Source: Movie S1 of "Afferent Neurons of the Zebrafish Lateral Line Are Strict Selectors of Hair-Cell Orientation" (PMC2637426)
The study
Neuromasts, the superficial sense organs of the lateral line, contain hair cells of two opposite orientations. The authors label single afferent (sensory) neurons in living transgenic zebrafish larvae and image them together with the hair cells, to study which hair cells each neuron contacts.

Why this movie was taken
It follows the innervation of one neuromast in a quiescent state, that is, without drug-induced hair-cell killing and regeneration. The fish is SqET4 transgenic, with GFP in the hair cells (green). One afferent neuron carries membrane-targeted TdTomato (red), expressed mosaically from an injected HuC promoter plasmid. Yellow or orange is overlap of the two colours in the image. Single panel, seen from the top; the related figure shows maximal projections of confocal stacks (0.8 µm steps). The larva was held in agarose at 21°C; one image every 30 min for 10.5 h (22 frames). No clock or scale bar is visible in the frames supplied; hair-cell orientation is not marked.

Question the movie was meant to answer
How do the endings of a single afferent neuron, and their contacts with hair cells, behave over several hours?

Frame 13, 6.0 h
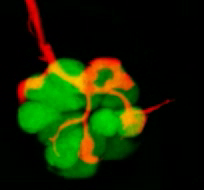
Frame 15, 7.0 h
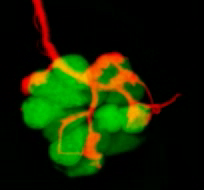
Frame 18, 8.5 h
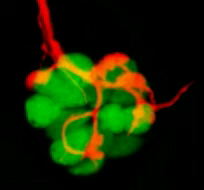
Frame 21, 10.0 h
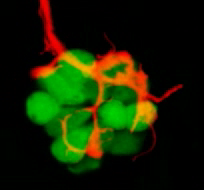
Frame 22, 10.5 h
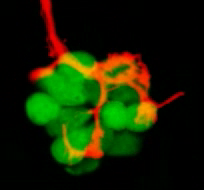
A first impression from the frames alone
A single thread precedes a web and then a sheet over a largely uncovered part of a hair cell. Seen: to 6.5 h much of this cell's outer side is free of neurite. At 7.0 h one thin thread runs along its margin from the outer lobe to the base of the long process, where a knob appears. At 7.5-8.0 h there are several strands and holes, and by 9.5-10.5 h most of the gap is filled. Inference: the ending may expand by laying an outline between two parts of the same arbor and filling it in. The other self-loop breaks instead, so self-contact can have opposite outcomes.

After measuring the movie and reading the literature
Nerve ending bridges, then covers, a bare rim
At one spot in one fish sense organ, a thin thread appeared to join two parts of the same nerve cell, and by the next image, half an hour later, the nerve ending covered most of the nearby rim of a hair cell in the projected image, although at most one of four such threads in the movie was followed by covering.

The causal test cannot be run on this movie, and the nearest test I could run came out against a general rule: of four self-bridges seen in this one neuron, one was followed by covering of a hair cell.

That one event is real. Until 6.5 h the outer rim of a dim hair cell, between the upper lobe and a lower ending, is mostly bare. At 7.0 h a thin thread spans from the lobe to the base of the long outer process, with a small knob there. At 7.5 h there are several strands and two holes, one over the cell and one outside it. In a band just inside the cell's own green edge, red coverage was .01-.15 in frames 4-15, apart from one transient of .32, and .67-.91 in frames 16-22. The jump survives every threshold tried; exposure, saturation, bleed and repeated frames do not explain it. It is larger than changes in fixed blocks elsewhere on the cells, though the site was chosen after seeing it.

The first description needs correcting. The covering is a step, almost all present one frame after the thread, not a slow fill to 10.5 h. The thread lies on the rim only near the lobe; lower down it projects up to 11 px outside the cell, so it is a chord across the gap, not an outline. The later closing is partly a 5-7 px outward shift of the inner branch. And the rim had been about 30% covered at 0-1 h.

What links thread and sheet is place, order across one 30-min interval, and persistence: the same lobe advanced at 5.0 h with a free filopodium and had withdrawn by 5.5 h. That is one event against one. Against a causal link, the clear lower-left bridge thickened to a ring, stayed unfilled and opened at frame 20; two fainter bridges, printed in Fig. 3F and G, led to nothing. Thin processes elsewhere were about 19% longer in the late frames, which favours a general burst, but off-cell red did not rise. Movie S3 gave no clear match in the frames viewed; S2 and S4 cannot test order.

The paper prints the bare, meshed and covered states in Fig. 3H-J, but text and arrowheads concern other neurites. Afferent filopodia are known to precede stable contacts, and loops in these arbors are counted elsewhere. What remains is one undescribed instance.

Commitment: ordinary filopodium-plus-lobe remodelling. Contact, fusion, scaffold function and synapse formation are all untested. Faster 3D imaging and thread ablation would decide.

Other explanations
Causal readings of the link (overlapping with the projection issues below). (1) Lobe advance independent of the thread, both outputs of one burst of motility: about 55%. For: wide sheet already present one frame after the thread; the same lobe advanced with a free filopodium at frame 11 (.01 to .32 to .07); +19% thin-process length elsewhere late. Against: off-cell red elsewhere shows no rise; only the bridged advance lasted.
(2) Thread as scaffold: about 12%; evidence as above.
(3) Branch movement, tilt or overlap as the main cause of the filling: about 20%, and a certain contributor to later closing. For: 5-7 px outward shift of the inner branch; mean green in the band falls from 79 to 58. Against: the rim step occurs with no branch shift and a stable outer edge.
(4) The thread passes outside the cell without touching it: about 30% for the thread itself, compatible with (1). For: its lower half projects outside the green edge. Against: nothing decisive; the sheet on the rim is a different structure and does not prove that the thread touched.
(5) Display, bleaching or alignment artefact: under 3%.

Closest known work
NEAREST: PMC4441055 (opened at passages; Dow 2015): lateral-line afferent terminals have immobile parts plus roaming filopodia, and filopodia extend along hair-cell projections before stable contact. Same: a thin process precedes stable contact. Differs: the scaffold is a projection of a new hair cell, not a bridge within one afferent. 
PMC11318972 (opened at passages; Sema7A 2024): counts loops ('minimal arbor cycles forming topological holes') and bare ends in lateral-line arbors. Same: loops are ordinary. Differs: the passages read compare whole networks and do not follow a single-neuron loop filling. 
PMC2637426 (source, opened): same movie; thin and bulged classes; pictures but does not describe the change. 
PMC10499261 (abstract only): rapid remodelling of single taste arbors in mice. 
Filopodium-then-veil in growth cones is general knowledge; a check searched it, none opened. Calyx searches (25, 32) gave no live formation sequence.
LEFT AS NEW: one undescribed instance of bridge, mesh and rim covering in that order.

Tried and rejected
'Bridges fill': rejected, 1 of 4. Lower-left bridge of frames 14-19 thickened to a ring, stayed unfilled and opened at frame 20; fainter lower-left thread near 2 h (Fig. 3F; frames 3-5) was gone by frame 8; faint thread from the lower right ending to the lower bulge (Fig. 3G) led to no covering in the frames viewed. 'Threads always precede covering': rejected; lobe filopodia in frames 7-10 reached away from the cell and no covering followed. Gradual fill: not supported. Fixed-window coverage as main measure: rejected because branch movement enters it (frame 1 reads .62). Branch edge was taken only at rows 90-100, as it merges with the lobe above. Bleaching, saturation, repeated frames, colour bleed: rejected. Late rise in motility: mixed. S3 sampled frames: no clean match.

